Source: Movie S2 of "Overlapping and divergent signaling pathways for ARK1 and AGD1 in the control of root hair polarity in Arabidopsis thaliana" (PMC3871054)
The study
The authors compare mutants in two genes, ARK1 (a kinesin with armadillo repeats) and AGD1 (an ARF-GAP linked to membrane trafficking), using double mutants and live imaging of fluorescent markers in growing root hairs. A root hair is a single tubular extension of a root epidermal cell that elongates at its tip.

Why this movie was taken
It is one of the ark1 mutant recordings of the RABA4b marker; a wild-type recording serves as comparison. The single greyscale panel shows a root hair of an ark1 (ark1-4 cross) seedling expressing EYFP-RABA4b, a small GTPase that labels trans-Golgi/secretory vesicle compartments; brighter means more EYFP signal. Spinning-disc confocal, 63x water-immersion objective; the methods describe projections of optical sections 1 µm apart, taken every 30 s to 1 min. Total elapsed time is 1 h over 51 frames; the exact interval is not given for this movie. No clock or scale bar is visible in the frames supplied.

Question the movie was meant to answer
Where is the EYFP-RABA4b signal in an ark1 root hair, and how do it and the cell's shape behave over time?

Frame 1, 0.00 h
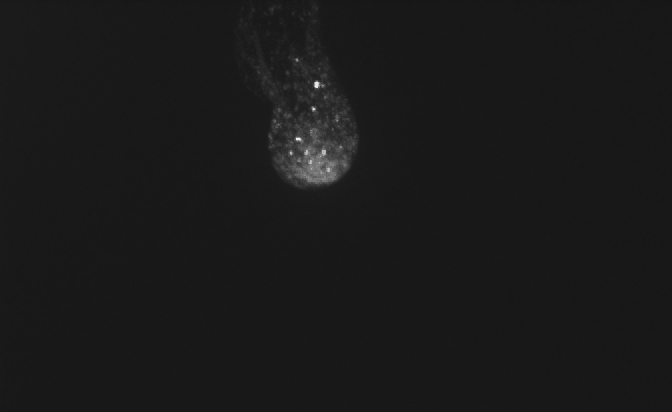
A root hair grows by adding membrane and wall only at its dome, and the GTPase RABA4b marks the trans-Golgi-derived secretory compartments that supply it. In other work on wild-type hairs, RABA4b gathers in the tip while growth continues and disperses when it stops; actin delivers the vesicles, while microtubules help keep the growth site centred and the tube straight. ARK1, a kinesin, probably acts through those microtubules, so this mutant tests whether the secretory focus still forms without normal ARK1 and whether it stays in place.

At the start, this ark1 cell does hold a polarised pool: EYFP-RABA4b forms a hazy cap against the apical dome, densest a little to one side of its centre, as expected of many vesicles too small to resolve. Larger, brighter puncta behind it are probably individual trans-Golgi compartments or clusters. Toward the base the signal thins to faint specks and lengthwise streaks, likely cytoplasmic strands beside the dark, probably vacuolar, interior. The apex is swollen wider than the neck behind it and the flank is indented on one side, so expansion has apparently already been spread too broadly or redirected. One frame cannot show whether the cell is still elongating.

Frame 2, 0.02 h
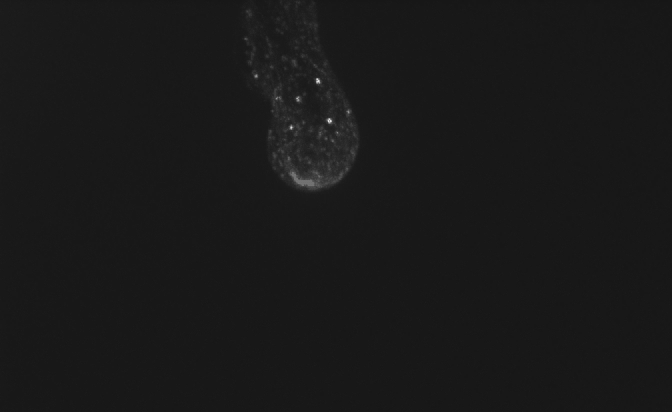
The secretory pool in this ark1 tip is mobile: within about a minute it goes from a broad, hazy cap to a compact patch pressed against the apical membrane. EYFP-RABA4b is now brightest in a short crescent on the indented-flank side of the dome's centre, opposite its earlier bias, with a fainter rim continuing around the other side. The vesicle supply is therefore still polarised, but its focus has probably wandered across the dome, as might happen if microtubule-dependent centring is weak. The whole cell also looks more sharply sectioned, so a change in imaged depth may explain some of the lost haze and even some of the shift.

The large puncta have rearranged and fewer lie just behind the dome, consistent with streaming on actin, although they moved too far between frames to match one to one. The swollen outline and indentation persist, and the apex has advanced barely, if at all, so growth is not yet established.

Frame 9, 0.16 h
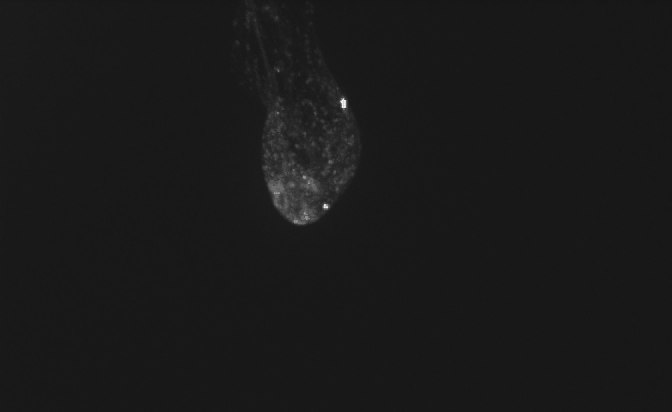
The ark1 cell is now clearly elongating, so tip growth is established. Its apex has advanced by roughly a third of the swelling's width in about eight minutes, while the widest part behind it has barely moved. Wall expansion has therefore narrowed to a smaller domain, and a tapered tip is emerging from the round bulb, offset toward the indented flank: that side of the dome expanded about twice as far as the other. RABA4b had formed a crescent there at 0.02 h, but the marker was central or on the other side again within a minute or two, so one brief focus is weak evidence that it set the new direction.

The secretory pool is unsteady: EYFP-RABA4b has alternated between broad haze, near absence and a compact apical patch, and now lies partly along the indented-side flank behind the apex, with only a thin rim at the tip. Irregular loss and recovery of tip RABA4b also occurs in growing wild-type hairs [PMC3792037], so fluctuation alone need not reflect missing ARK1; a shifting position might, though changing imaged depth could contribute. Bright compartments keep moving through the bulb, and lengthwise strands in the shank suggest continued actin-based streaming.

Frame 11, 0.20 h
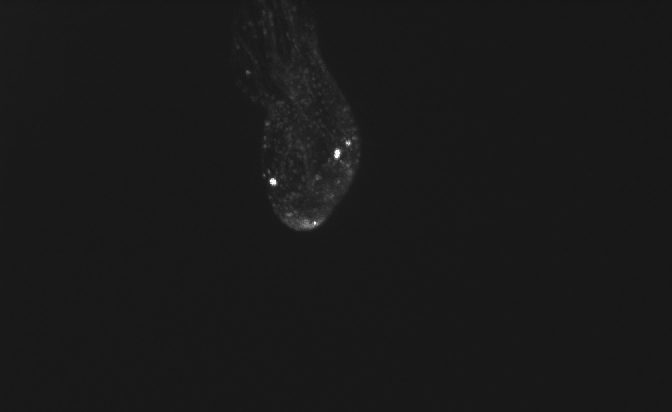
The ark1 cell has rebuilt its secretory focus at the growing apex. The EYFP-RABA4b haze along the indented-side flank faded within about a minute, leaving almost no apical enrichment, and then a compact cap formed against the dome, close to the present growth axis. So the machinery that gathers vesicles at the tip still works in this mutant, while the pool's position and size remain unsteady. Uneven delivery, rapid fusion or recycling could each empty and refill it; a change in imaged depth may exaggerate the swing.

The apex advanced slightly, by about a twentieth of the bulb's width, with most of that gain as the cap returned. That fits renewed vesicle supply supporting growth, but the step is too small to show that one drives the other. The few very bright bodies relocated from behind the dome to both flanks, probably by actin-based streaming; they may be RABA4b aggregates rather than single trans-Golgi compartments.

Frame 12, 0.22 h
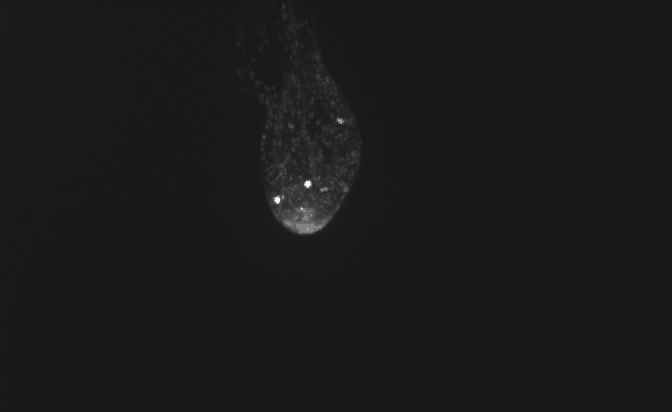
The ark1 tip is loading its secretory pool further: the thin EYFP-RABA4b cap that had just re-formed has become brighter and deeper within about a minute. It now fills the apical dome almost symmetrically about the growth axis, with a fainter haze reaching back into the bulb. Delivery or retention of vesicles is therefore probably outpacing fusion and recycling for the moment, and the focus has stayed on the apex rather than jumping to a flank. Without ARK1 the cell can thus still build a large, centred pool, at least briefly; a change in imaged depth could add to the brightening.

The apex advanced again by roughly a twentieth of the bulb's width, while the bulb barely widened. The shoulder away from the indentation moved out almost as far as the apex, however, which it had not done while the taper was forming. This one-minute step is small, but it may mean that the expanding domain is broadening even with the pool centred. Two very bright bodies now lie behind the densest cap, one near a flank and one near the midline. They probably moved there by actin-based streaming, and the vesicle-rich apex may exclude such large bodies.

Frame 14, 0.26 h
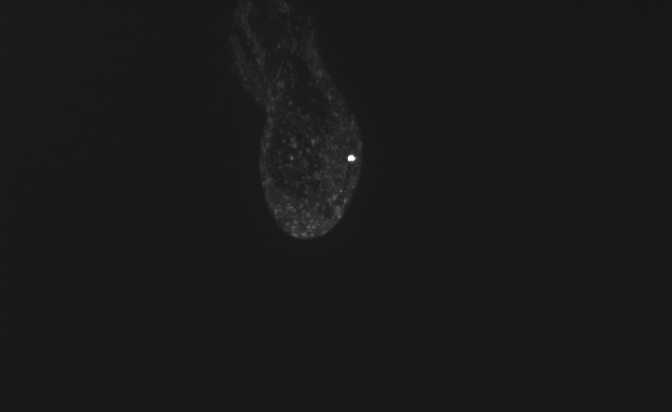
The ark1 tip has lost its loaded secretory pool within about two minutes, and its elongation has slowed while expansion spreads sideways. The dense EYFP-RABA4b cap first thinned to a rim and then gave way to separate puncta scattered through the dome. The vesicles were probably fused or recycled faster than they were replaced, and larger trans-Golgi compartments may have moved into the space they left. A shift in imaged depth could also exchange haze for puncta.

The apex still advanced by about a twenty-fifth of the bulb's width, but at less than half its average speed between 0.02 and 0.22 h. The shoulder away from the indentation moved outward further than the apex, so the taper is already becoming blunt. Slower growth fits weaker vesicle supply, although expansion without a visible cap shows that softened wall, or vesicles too sparse to see, can sustain some of it under turgor. No marker focus on that shoulder announced its expansion.

While the cap was thin, a very bright body lay against the apical membrane, so my suggestion that the apex excludes such bodies holds, at most, when it is packed with vesicles. Only one is now visible, along the opposite flank, consistent with rapid streaming.

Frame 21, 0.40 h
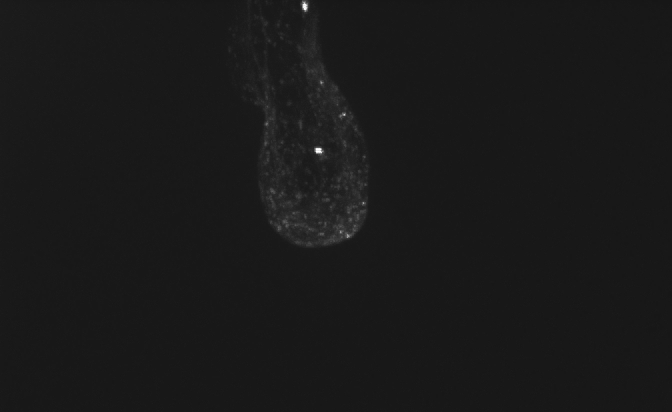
The ark1 hair is changing growth direction and losing its narrow tip. Its main expansion is now on the dome's shoulder away from the indentation, which moved out by about a fifth of the bulb's width, twice as far as the apex, and turned the tapered end broad and lopsided. EYFP-RABA4b gathered along that shoulder at 0.28 h and persisted there through 0.38 h. The shoulder had begun to expand before this, by 0.26 h, and did so fastest around 0.26–0.32 h, so the displaced focus did not start the bulge. Secretion there may instead have sustained expansion, or vesicles may have been drawn to wall that was already yielding. Either would fit a growth site poorly anchored without ARK1, although one cell cannot show cause.

The apex advanced by only about a tenth of the bulb's width, more than half of it before 0.32 h, and then crept at roughly a quarter of its early speed.

Now RABA4b is mostly dispersed puncta, with a thin apical rim and a few bright spots at the new shoulder, so secretion is probably weak or diffuse. Up to three very bright bodies were visible at once and kept changing position, so streaming continues even as forward growth slows.

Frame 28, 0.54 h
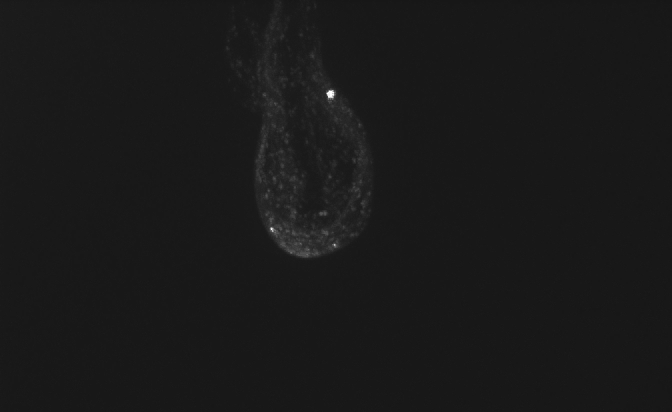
The ark1 cell has moved its secretory focus again, back to the indented-flank side, and forward growth has picked up. A faint EYFP-RABA4b haze behind the dome at 0.42 h dispersed, then a compact patch formed at 0.48 h on the indented side, at the end of a thick lengthwise strand. The strand is probably cytoplasm carrying actin cables that deliver vesicles. The patch broke up into puncta, and a thin cap now lines the apex, still biased that way.

The apex has crept forward by about a tenth of the bulb's width, and its speed roughly doubled from about 0.46 h, around when the patch formed. Its foremost point has shifted toward this side, rounding off the lopsided end. The indented side had already begun to expand slightly faster than the other shoulder by 0.42–0.46 h, so the patch coincides with the faster growth but probably did not start the change of side. The earlier slowing was therefore not permanent arrest. The bulb also widened, by about 7%, so expansion remains poorly confined.

The dark interior, probably vacuole, forms a long cleft toward the tip, perhaps reflecting slow growth or a different imaged depth. A very bright body has been parked near the neck since 0.52 h while smaller puncta keep rearranging.

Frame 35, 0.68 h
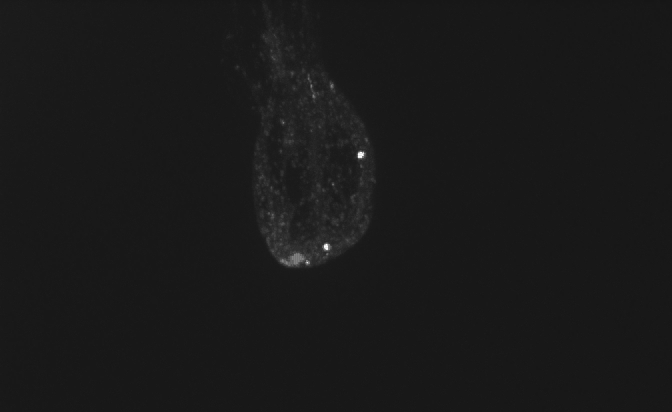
The ark1 hair keeps creeping forward while its growth axis turns further toward the indented flank. The apex advances fairly steadily, by just under a tenth of the bulb's width. Its foremost point shifts to that side, leaving the opposite shoulder as an oblique face.

The thin EYFP-RABA4b cap dispersed early, leaving the marker evenly spread at 0.56 h. Marker then returned weakly, as haze along the indented-side flank at 0.60 h and a faint spot there at 0.64 h, before a dense patch appeared at the new apex within about a minute. The focus thus remains intermittent but has mostly kept to the side that is expanding, about twice as far as the other. That agreement links secretion with the turn without showing which leads; the dense patch itself came when expansion on that flank was already declining. This patch is more discrete than earlier caps, so it may be a cluster or aggregate rather than freshly loaded vesicles.

The parked bright body, or another like it, is moving again, and strands across the probable vacuole keep rearranging. A beaded line near the neck may be compartments on one actin cable, or one moving body caught in successive optical sections.

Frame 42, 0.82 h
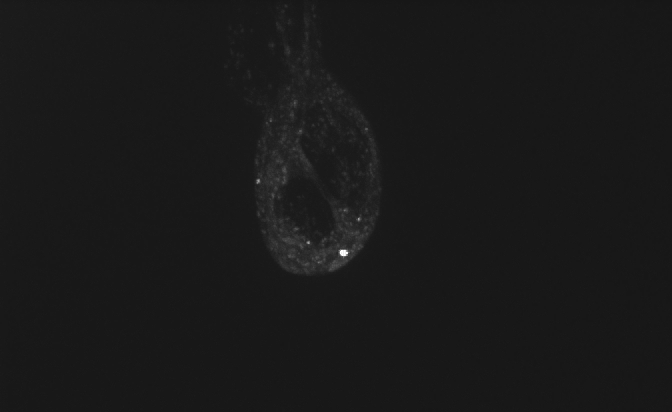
The ark1 cell is swinging its growth away from the indented flank and toward the opposite shoulder. The indented side of the dome has almost stopped expanding, while the oblique face on the other shoulder fills out nearly as fast as the apex advances. The foremost point has therefore moved back toward the midline.

The dense EYFP-RABA4b patch shrank within about a minute and was gone by 0.72 h, so it was more likely a short-lived vesicle pool than the stable aggregate I considered. Weak haze then spread across the apex, gathered on the opposite shoulder at 0.78 h and now forms a small crescent there. The shoulder's expansion was already rising at 0.70–0.76 h, while the marker was still spread out, so the focus again joined a change of direction rather than announcing it.

The apex advanced by only about a twentieth of the bulb's width and the bulb widened by about half as much, consistent with a broad, poorly anchored growth site.

The strand crossing the probable vacuole swung and thickened, ending at the haze on that shoulder at 0.78 h; it is probably an actin-rich delivery route. A rounded vacuolar lobe now sits close behind the dome. Very bright bodies travelled to the neck and later appeared near the apex, so streaming remains vigorous despite slow growth.

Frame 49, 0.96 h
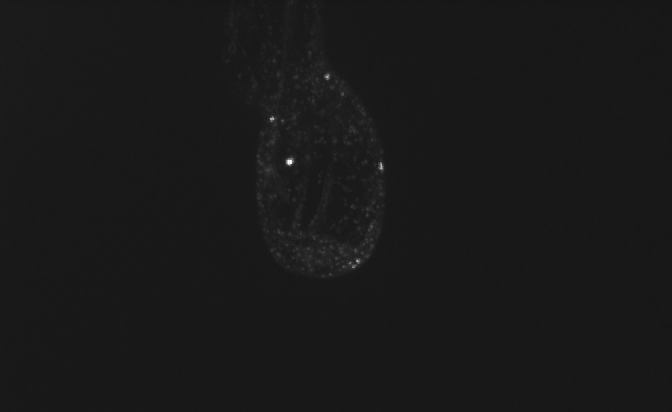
The ark1 tip has let its secretory pool run down and its forward growth has almost stalled, but the cell is still expanding sideways. The apex gained only about a fortieth of the bulb's width, while the shoulder away from the indentation moved out about three times as far and drew the foremost point toward it. Growth has thus been redirected more than stopped, at least until about 0.92 h, when the shoulder slowed too.

The crescent of EYFP-RABA4b on that shoulder spread into a broader apical haze by 0.84 h, then mostly gave way to puncta. It returned weakly there at 0.88 h and faded again. Marker and expansion now share a side, but this shoulder was already expanding before the marker collected on it. The apex holds scattered puncta, with a few brighter ones at the shoulder, so vesicle supply is probably low or poorly focused. The signal in the rest of the cell also fell by nearly a third, so bleaching or imaged depth explains part of the loss.

Strands across the probable vacuole keep rearranging, and two now reach a shallow cytoplasmic zone at the tip. Very bright bodies still travel between apex, flank and neck, so streaming persists: the cell has probably lost focused secretion rather than transport itself.

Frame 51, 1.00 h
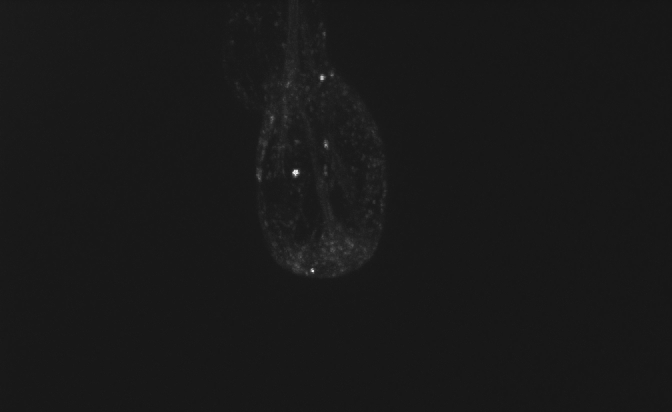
The ark1 tip is gathering vesicles again, but behind the dome rather than against its membrane, and the cell does not measurably elongate. EYFP-RABA4b haze first thickened on the shoulder away from the indentation, beside a small patch behind the apex, then spread into a mottled zone nearer the midline. A thick strand across the probable vacuole now ends in this zone, so it is probably a cytoplasmic delivery route. Supply may be recovering without being focused on the apical membrane, although imaged depth could add to the change. One bright punctum at the apex is too discrete to count as a rebuilt cap.

The brightest body slid tipward along a strand near the indented flank, then drifted slightly back, consistent with actin-based movement.

Over the hour, this cell could still form RABA4b foci, but they came and went and changed sides, usually joining a side of the dome that had already begun to expand. Vesicle gathering therefore does not require normal ARK1. The unstable growth site fits a role for ARK1 in anchoring it, but the order of events gives no sign that wandering vesicles steered the cell; wall or membrane-domain changes could come first.

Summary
A root hair elongates where secretory vesicles add membrane and wall. In this ark1 cell, EYFP-RABA4b shows that supply forming, dispersing and changing sides. At 0.00 h a hazy apical cap filled a swollen tip. By 0.16 h a narrower tip had emerged toward the indented flank, and the cap was rebuilt at 0.20 h, enlarged at 0.22 h and lost by 0.26 h. As it was lost, elongation fell to less than half its earlier speed and the opposite shoulder began to bulge; marker gathered there from 0.28 h. Growth then turned toward the indented side, with patches at 0.48 h and 0.68 h, and swung back to the opposite shoulder from about 0.70 h, where marker followed at 0.78 h.

The apex advanced about one starting bulb width in total, roughly half of it by 0.22 h, and had stopped by the end. The bulb widened by about 40%. Late expansion was mainly at the shoulder, so growth was redirected before it faded. Bright bodies kept moving, probably on actin, so transport outlasted fast elongation.

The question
EYFP-RABA4b lies in scattered compartments and, intermittently, in an apical or shoulder focus. The cap is broad at 0.00 h, compact at 0.20 h, largely dispersed at 0.40 h and a dense off-centre patch at 0.68 h; at 1.00 h a mottled zone lies behind the dome. The cell elongates quickly, then slowly, changing direction and becoming wider and blunter. In the paper's wild-type recording the hair stays straight, advances about five hair widths in 50 min and keeps a bright apical cap almost throughout, typically nearly four times the shank signal, against about twice here. A second ark1 hair, which keeps changing direction, mostly holds a strong cap. Losing the cap is therefore not a necessary result of losing ARK1 and goes more with this hair's slow, swelling growth. Other work also saw irregular loss and recovery of tip RABA4b in wild-type hairs, without a detectable relation to short-term growth oscillations [PMC3792037]. The movie shows an unstable growth site in one mutant cell; blaming ARK1 needs more hairs, and changing imaged depth could exaggerate some fluctuations.

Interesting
First, the growth direction changed before RABA4b did. When the two sides of the dome are compared, expansion led marker by about three to four minutes, as at 0.22–0.28 h and 0.70–0.78 h. The vesicle focus may follow, rather than steer, a site set by something upstream such as ROP, calcium or local wall yielding. There were only a few switches, so the lag is tentative. Imaging RABA4b with a ROP2 or calcium reporter in many hairs, then displacing the focus with a local calcium stimulus, would test this.

Second, dark, probably vacuolar space spread through the bulb mostly after elongation had slowed at about 0.22 h, and had already reached within roughly 0.4 bulb widths of the apex by about 0.5 h, with no clear later approach. Vacuole filling may therefore follow slower growth rather than cause it. In the paper's vacuole-membrane recording of another ark1 hair, a large vacuole also reaches close behind the tip, but timing here is uncertain; imaging a tonoplast marker with RABA4b at fixed depths would help.

Third, a few very bright bodies travelled between neck and apex throughout. They could be compartment clusters or overexpression aggregates. Their motion is clear, but their identity is not. Trans-Golgi co-markers, a native-promoter reporter and wild-type counts could identify them; low-dose latrunculin would test whether actin moves them.

